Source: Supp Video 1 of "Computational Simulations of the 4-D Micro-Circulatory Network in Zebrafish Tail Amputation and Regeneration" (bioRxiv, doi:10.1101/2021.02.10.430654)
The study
The authors cut the tail tip of zebrafish embryos at 4 days post fertilization (dpf), follow the small vessels and blood flow for 3 days, and combine imaging with computer simulation of flow and wall shear stress.

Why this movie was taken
It shows blood flow in an uncut tail; the printed label reads "unamputated dsRed". The line is Tg(fli1:eGFP; Gata1:ds-red). Only the ds-Red signal is shown, in greyscale, in a single panel: bright spots and streaks are labelled blood cells, mostly erythrocytes. Vessel walls (eGFP) are not shown. The paper describes the tail network as dorsal aorta, posterior cardinal vein, segmental vessels and dorsal longitudinal anastomotic vessels, but none is labelled here. Blood-cell movies were taken on an inverted microscope with a CCD camera; velocimetry used 20 frames per second, but this file's real frame interval is not confirmed, and many frames are duplicates. Exact age (4 to 7 dpf) is not stated; 4 dpf is likely from the video order. No clock or scale bar is visible.

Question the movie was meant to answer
How do blood cells move through the vessels of an intact tail, and in which directions?

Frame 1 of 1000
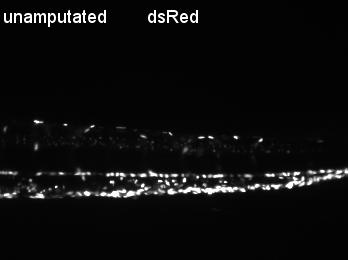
Labelled blood cells, mostly erythrocytes, are filling a closed circuit in the intact tail and so reveal vessels whose walls are not shown. In zebrafish of this age, the heart drives blood tailward through the dorsal aorta; it turns into the caudal vein near the tail end and returns toward the trunk. Segmental arteries carry a smaller share up between the somites to the dorsal longitudinal anastomotic vessel (DLAV), and segmental veins bring it back. The movie will test these directions in an uncut tail, the baseline for amputation.

The main loop is well supplied. A narrow, nearly single-file row of ds-Red cells marks what is probably the aorta, and a broader, denser band ventral to it the vein; the two converge toward the tail tip. Cells scattered between them probably occupy the caudal venous plexus, where some could be lodged or maturing erythroid cells rather than flowing ones. Far dorsally, only isolated cells mark the likely DLAV, with a few in presumed segmental vessels below it, so these branches hold far fewer red cells at this instant. Some cells there look elongated, from motion during the exposure or from the erythrocytes' flattened shape. One frame cannot establish direction or speed.

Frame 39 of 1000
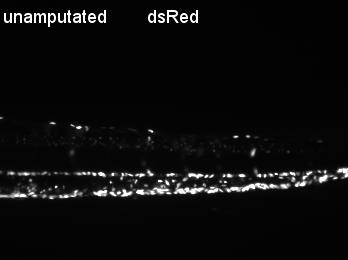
The intact tail shows the direction of its main loop here: aortic ds-Red cells, and the gaps between them, step tailward, while those in the caudal vein step trunkward. Aortic cells alternate between spots and long streaks and travel about three times as far per step in a surge, as expected if each heartbeat drives them; caudal vein cells advance almost evenly.

The dorsal circuit works as a set of local loops, with blood in the DLAV running both ways. Near the tail end, cells climb a segmental vessel from the aorta, so it behaves as an artery, and then run trunkward in the DLAV. The next well-marked segmental vessel toward the trunk takes cells from both DLAV sides and sends several down, so it behaves as a vein. One segment farther trunkward, DLAV cells hook into the top of another likely vein while dimmer cells climb at the same position, probably in an artery on the other side of the tail. From the trunk, that vessel is called the first vein below and its tailward neighbour the second. Flow direction in each DLAV stretch probably follows the pressure difference between neighbouring arteries and veins.

Several plexus cells hold their positions, supporting the earlier suggestion of lodged or resident erythroid cells.

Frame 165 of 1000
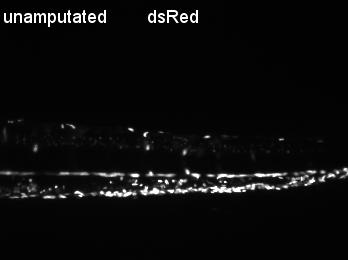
The heartbeat's pulse reaches the whole length of the aorta but has mostly faded by the vein. Aortic ds-Red cells smear into streaks and resolve again about every 12 frames, moving on average twice as fast in the surge as between surges, while caudal vein cells stay distinct and vary in speed by only about a tenth. Small-vessel resistance and wall compliance probably absorb the pulse. No heart rate follows, because the real frame interval is unknown.

At least four segmental vessels now carry red cells, but in bursts. Cells fill the artery near the tail end and form a row in the DLAV. The row then bends into the second vein and runs down to its foot, confirming that vessel as an exit. One bright cell leaves the same stream earlier and creeps down a slender vessel between the two, reaching the aorta's level only after several heartbeats, so this branch is also draining but poorly supplied. Uneven sharing of red cells at branch points probably causes the bursts; vessels that look empty may still carry unlabelled plasma. In the first vein, a cell curves around the DLAV junction, either bending or blurred along its path.

The same plexus cells remain in place through these pulses, strengthening the case that they are lodged or resident.

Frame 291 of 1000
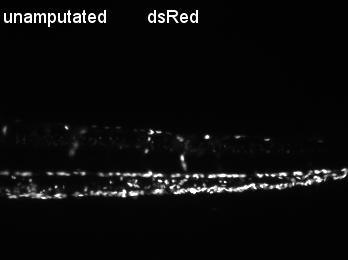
The intact tail repeats its dorsal loop, with the second vein again draining the tail-end artery. Another burst of ds-Red cells enters that artery near the aorta and forms a row in the DLAV. Cells then gather at the junction with the second vein and fill its lower part by the current frame. A short streak again links the foot of this vessel toward the caudal vein, as a venous connection would. The first vein also keeps carrying cells, with similar brief streaks beneath it, so neighbouring veins probably share the return.

Sharp cells and broad, dim cells appear in the same segmental positions, sometimes side by side, and two broad cells even rise slowly beside the second vein's descending ones. These are probably left and right vessels at different depths, superimposed here, though motion blur may contribute. Each well-supplied DLAV stretch meanwhile keeps one direction, so the opposing directions belong mainly to different stretches rather than to reversals.

Aortic pulsation and the stationary plexus cells persist, so the circuit is repeating rather than changing.

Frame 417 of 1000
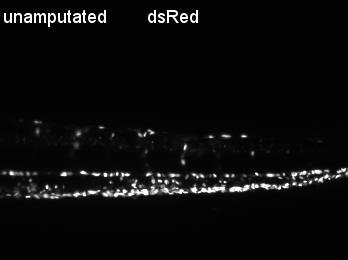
The trunkward half of the tail also pairs supply with drainage. In each of two sparsely supplied segments there, a single ds-Red cell climbs from the aorta to just below the DLAV by the current frame. In the more trunkward of them, earlier cells climb, pause below the DLAV, then come down looking broader and dimmer, and cells pass on toward the caudal vein beneath it. Sharp ascent and blurred descent suggest an artery and a vein on opposite sides, joined near the top, rather than one reversing vessel. Between these segments, a vessel with broad, dim cells drains steadily and is a third vein, as cells cross the aorta from its foot to the caudal vein. Short artery-to-vein loops along the DLAV would explain its mixed directions without requiring reversals.

The two neighbouring veins farther tailward keep draining, with links toward the caudal vein lighting up beneath both. The second vein takes DLAV cells from both sides. At the first vein cells form a Y, but its tailward arm consists of cells that have just crossed the junction from the trunkward side and hook back in.

During that pulse at least six segmental vessels hold cells, so the earlier count of four partly reflected intermittent red-cell entry.

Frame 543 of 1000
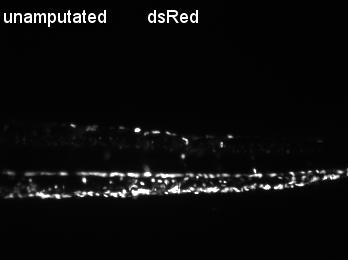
Red cells in the DLAV can pass one draining vein and leave by the next. A dense row now crosses the top of the first vein, and its cells step tailward, slowly, toward the second, where one bends into the vein's top by the current frame. Earlier in the interval, a cell entered that top from the tailward side, so the second vein collects from both directions. The first vein also keeps draining: cells appear near its top, then at its foot, repeatedly. Its exit takes only part of the local flow.

The row probably comes from an artery overlapping the first vein. Dim cells climb fast at that position while sharp ones descend, and from the point where the climbers reach the DLAV some cells run tailward along this row and others run trunkward to the third vein. No cell returns along the row toward the first vein, so that vein is fed from its trunkward side only.

The tail-end artery keeps receiving intermittent cells from the still-pulsing aorta. One bright cell drops out of its DLAV stream and starts down the slender vessel, which again drains slowly.

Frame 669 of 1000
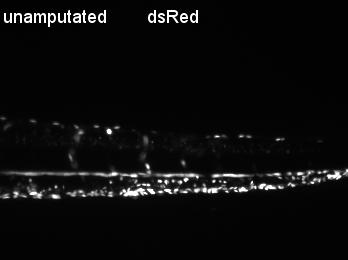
The artery just trunkward of the first vein now has firmer support. An unusually bright ds-Red cell, or tight cluster, climbs it from the aorta and halts just below the DLAV by the current frame; it has not yet shown which way it turns. The first vein fills along its stem, and cells then appear at its foot, while the second still collects and drains.

At the tail-end artery, most cells turn trunkward at the DLAV junction, but two in turn move tailward into a short extension of the DLAV, slow down and gather near its far end without going on. This is probably a blind end or a hairpin between left and right sides rather than a second outlet.

The current heartbeat smears aortic cells into a nearly continuous streak that breaks into shorter marks toward the tail tip. Aortic surges are slower distally, probably as branches draw off blood and compliance damps the pulse.

One red cell lodges on the aorta's dorsal edge at the foot of the third vein, holds there for about seven heartbeats, then lifts off and climbs that segment by the current frame. Temporary plugging of a small artery overlapping the third vein would explain this. The resident plexus cells still do not move.

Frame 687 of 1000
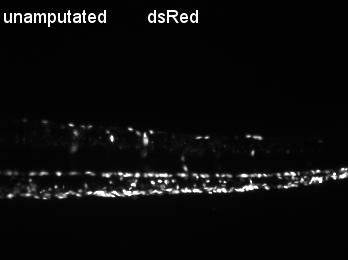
Single red cells can now be followed through the tailward loop, confirming both ends of it. One ds-Red cell leaves the aorta, climbs the tail-end artery and reaches the DLAV. Meanwhile the foremost cells of an older DLAV row step trunkward, and one bends into the second vein and descends to the aorta's level.

The pair of cells that had entered the DLAV extension tailward of the artery's top now comes back trunkward and rejoins the junction. No other cells arrive from beyond, so this fits a blind end or hairpin loop rather than a more distal supply.

The bright cell in the artery just trunkward of the first vein stays below the DLAV, then starts back ventrally. It may be turning into a paired vein, as cells in the sparse segment farther trunkward appeared to do, or being refluxed. A dimmer cell climbs steadily beneath it at another depth, so arterial supply there remains likely. The cell released from the foot of the third vein completes its climb to the DLAV, showing that an artery overlaps that vein too. Cells again form a Y over the first vein, its tailward arm made of cells just past the junction.

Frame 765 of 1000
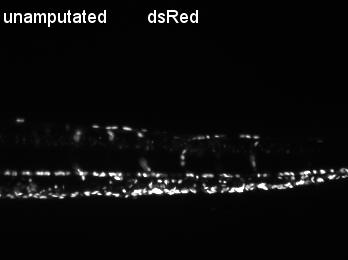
One DLAV cell now traces the bypass around the first vein. An unusually bright ds-Red cell just tailward of that vein's top advances tailward in steps, turns into the second vein and appears partway down it. Rows arriving from the tail-end artery meet it there, so two streams share the second vein.

The first vein empties and refills: one group descends to its foot, then a DLAV row bends in from the trunkward side. Uneven red-cell delivery probably causes these bursts.

In the segment just trunkward of the first vein, the bright cell that had halted below the DLAV runs down to the aorta within two heartbeats, so it was not permanently wedged. A cell of similar brightness then stays just ventral of the aorta, below the segment's foot. It is probably the same cell, lodged in the link to the caudal vein. Later a broad, dim cell climbs the same segment from the aorta to the DLAV, so oppositely directed left and right vessels probably overlap.

Another red cell lodges at the foot of the third vein, on the aorta's dorsal edge, while other cells continue past it to the caudal vein.

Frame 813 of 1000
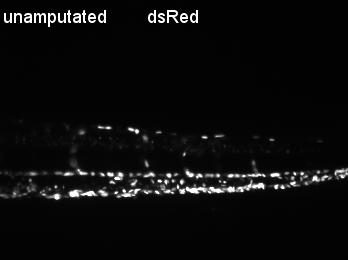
The segmental position just trunkward of the first vein now drains the DLAV as well as receiving arterial cells. One sharp ds-Red cell descends it in steps from just below the DLAV to the aorta's edge, over about two heartbeats and without turning back, so brief pulsatile reflux is unlikely. The broad, dim cell that climbed there before lay at a different depth. An artery and a vein on opposite sides, joined near the top, would explain both.

The DLAV stretches on either side of the third vein converge on it. One cell trunkward of it runs tailward to its top, while rows leaving the first vein's junction run trunkward toward it. A short bright row is about halfway along by the current frame. The first vein fills and empties repeatedly from cells crossing its junction. A cell just beyond its top creeps tailward much more slowly, as expected if this vein takes most of that stream.

The second vein keeps draining while the row feeding it thins to a few cells, probably reflecting sparse red-cell entry upstream rather than stopped flow. The cell beneath the aorta and the one at the third vein's foot stay lodged.

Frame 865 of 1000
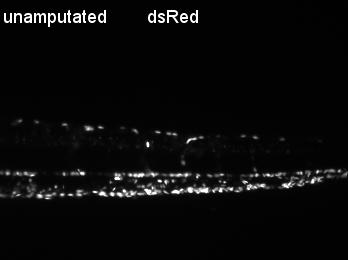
The tailward loop now feeds the second vein visibly from its tailward side. A short ds-Red row advances trunkward in steps from the tail-end artery's stretch of the DLAV and by the current frame bends into the second vein, where one elongated cell curves round the junction. On this vein's other side, cells still creep tailward from the first vein, so the two streams converge without any reversal of the DLAV between the veins.

The first vein clearly overlaps an artery. A sharp, bright cell lingers at the vein's top through aortic surges, then begins to descend, while broad, dim cells rise at the same position and reach the DLAV. Slow entry of one cell beside fast climbers suggests low flow at the vein's mouth, or a cell briefly caught at the branch point. Another broad cell rises one segment farther trunkward, in the small artery there.

The third vein drains, then empties briefly, while new DLAV cells approach its top from both sides. The gap therefore probably reflects uneven red-cell arrival rather than a bypass.

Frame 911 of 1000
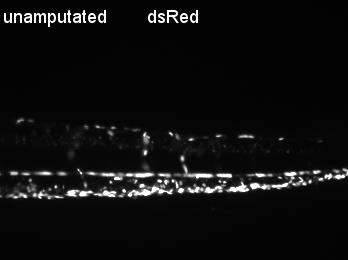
Arterial supply between the first and third veins is now clearer. Around an aortic surge, one broad, dim cell leaves the aorta in the sparse segment there, then climbs to just below the DLAV. This repeats the earlier climbs and supports a small artery in that segment.

At the first vein, the sharp cell completes its descent to the aorta's edge while dim cells rise past it. A second sharp cell then turns in from the DLAV and descends, with more gathering above. Such repeated opposite traffic strongly favours an artery and vein on different sides over one reversing vessel.

The tail-end artery probably receives the pulse too: a cell streaks midway up it during the surge, reaches the DLAV, and a short row then lies trunkward. The second vein keeps draining to the aorta's level. In the third vein, a bright group runs down the stem, crosses the aorta and is followed by a bright cell nearer the caudal vein, showing the venous connection in use. The resident plexus cells and the lodged cell beneath the aorta stay put.

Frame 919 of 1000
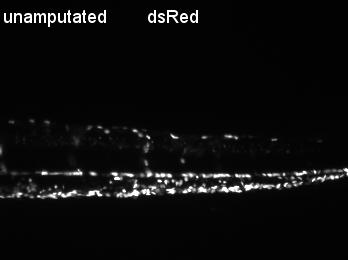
The DLAV sorts arterial blood among several veins as the aortic surge fades and ds-Red streaks break into separate cells. At the first vein's position, dim cells climb while a sharp cell descends more slowly, and one riser appears to leave trunkward along the DLAV. Farther along, cells step the same way and a broad one bends down into the third vein. Beyond that vein, two cells move tailward while a third moves trunkward. At the trunkward edge, cells rise from the aorta in a segmental artery that reaches the DLAV where these directions part, so this artery feeds both ways and the third vein receives from both sides.

The second vein drains while a row keeps advancing trunkward on its tailward side. Between this vein and the first, a sharp and a dim cell approach each other and overlap, probably in left and right DLAVs at different depths.

The tilted mark on the aorta at the third vein's foot never moves, so it is a lodged cell. It is separate from the cells that pass to the caudal vein beneath it and does not count for or against that connection.

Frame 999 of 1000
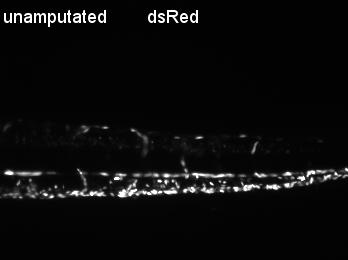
The third vein now shows its full venous path. Broad cells fill its stem, a streak links its foot to the caudal vein, and this sequence repeats by the current frame, past the cell still lodged on the aorta.

At the first vein, two sharp ds-Red cells descend in turn from the DLAV to the aorta's edge at a similar pace, the second through an aortic surge. A dim cell low at the same position is then followed by a streak near the top, probably an arterial cell rising on the other side.

The second vein takes cells from both DLAV arms, and a chain reaches its foot. Its trunkward arm brings cells that have passed the first vein, and its tailward arm brings cells from the tail-end artery, where another cell streaks upward in the last frames. Two cells held out in the DLAV extension beyond that artery return to the junction early in the interval, as others did before. The intact tail therefore ends as it began: steady arterial supply shared among parallel veins by local DLAV loops, with no lasting rerouting seen.

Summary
The heartbeat drives red cells tailward along the aorta, and a broader caudal vein returns them trunkward. Segmental arteries feed local DLAV loops that drain through neighbouring segmental veins. Times are frame numbers because the real interval is unknown; one heartbeat takes about 12 frames.

Supply was sparse dorsally at frame 1. From 1 to 39, the second vein, the next well-marked vessel trunkward of the tail-end artery, already drained both sides of the DLAV. By 417 a third vein and sparsely supplied segments beside it were carrying cells. By 543 DLAV cells were passing the first vein and leaving by the second. Between 637 and 687, two cells entered a DLAV extension beyond the tail-end artery and came back.

At 999 the pulsing circuit persists, without visible lasting rerouting.

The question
The movie largely answers it. Aortic cells move tailward and caudal vein cells trunkward throughout, as known anatomy predicts (PMC8971683). The tail-end artery and a trunkward-edge artery carry cells only upward. The first, second and third veins carry cells down, and cells cross the aorta beneath the third to the caudal vein. DLAV direction is local: trunkward from the tail-end artery to the second vein, tailward from the first vein's junction to the second, trunkward from that junction to the third, and tailward to the third from the trunkward edge. Several segments carry cells both ways, probably as overlapping left and right vessels. Absolute speed cannot be given without a frame interval and scale.

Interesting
1. DLAV blood is shared among veins: cells bypass one exit and take another (697–765), while main stretches keep their direction. Local pressure differences probably set the split. Confidence is good for directions, moderate for cause; fast volumetric imaging of fli1:eGFP walls with tracked red cells would test it.

2. Some plexus cells stay put throughout, and flowing cells also lodge. One held at the third vein's foot from 575 to 659, then climbed; another took its place from about 705. A bright cell descended the segment just trunkward of the first vein (685–705) and probably lodged beneath the aorta from 709 to the end. In other work the caudal tissue is haematopoietic (PMC5353684), so resident cells could be maturing erythroid cells or lodged erythrocytes. Photoconversion with maturation or macrophage markers would distinguish these.

3. The pulse is strongly damped before the caudal vein: mean aortic speed about doubles in each surge, but caudal vein speed varies by only about a tenth. A flow model also finds the caudal artery more pulsatile than the vein (PMC10721208). High-speed velocimetry with heart rate slowed by drug would show where damping occurs.

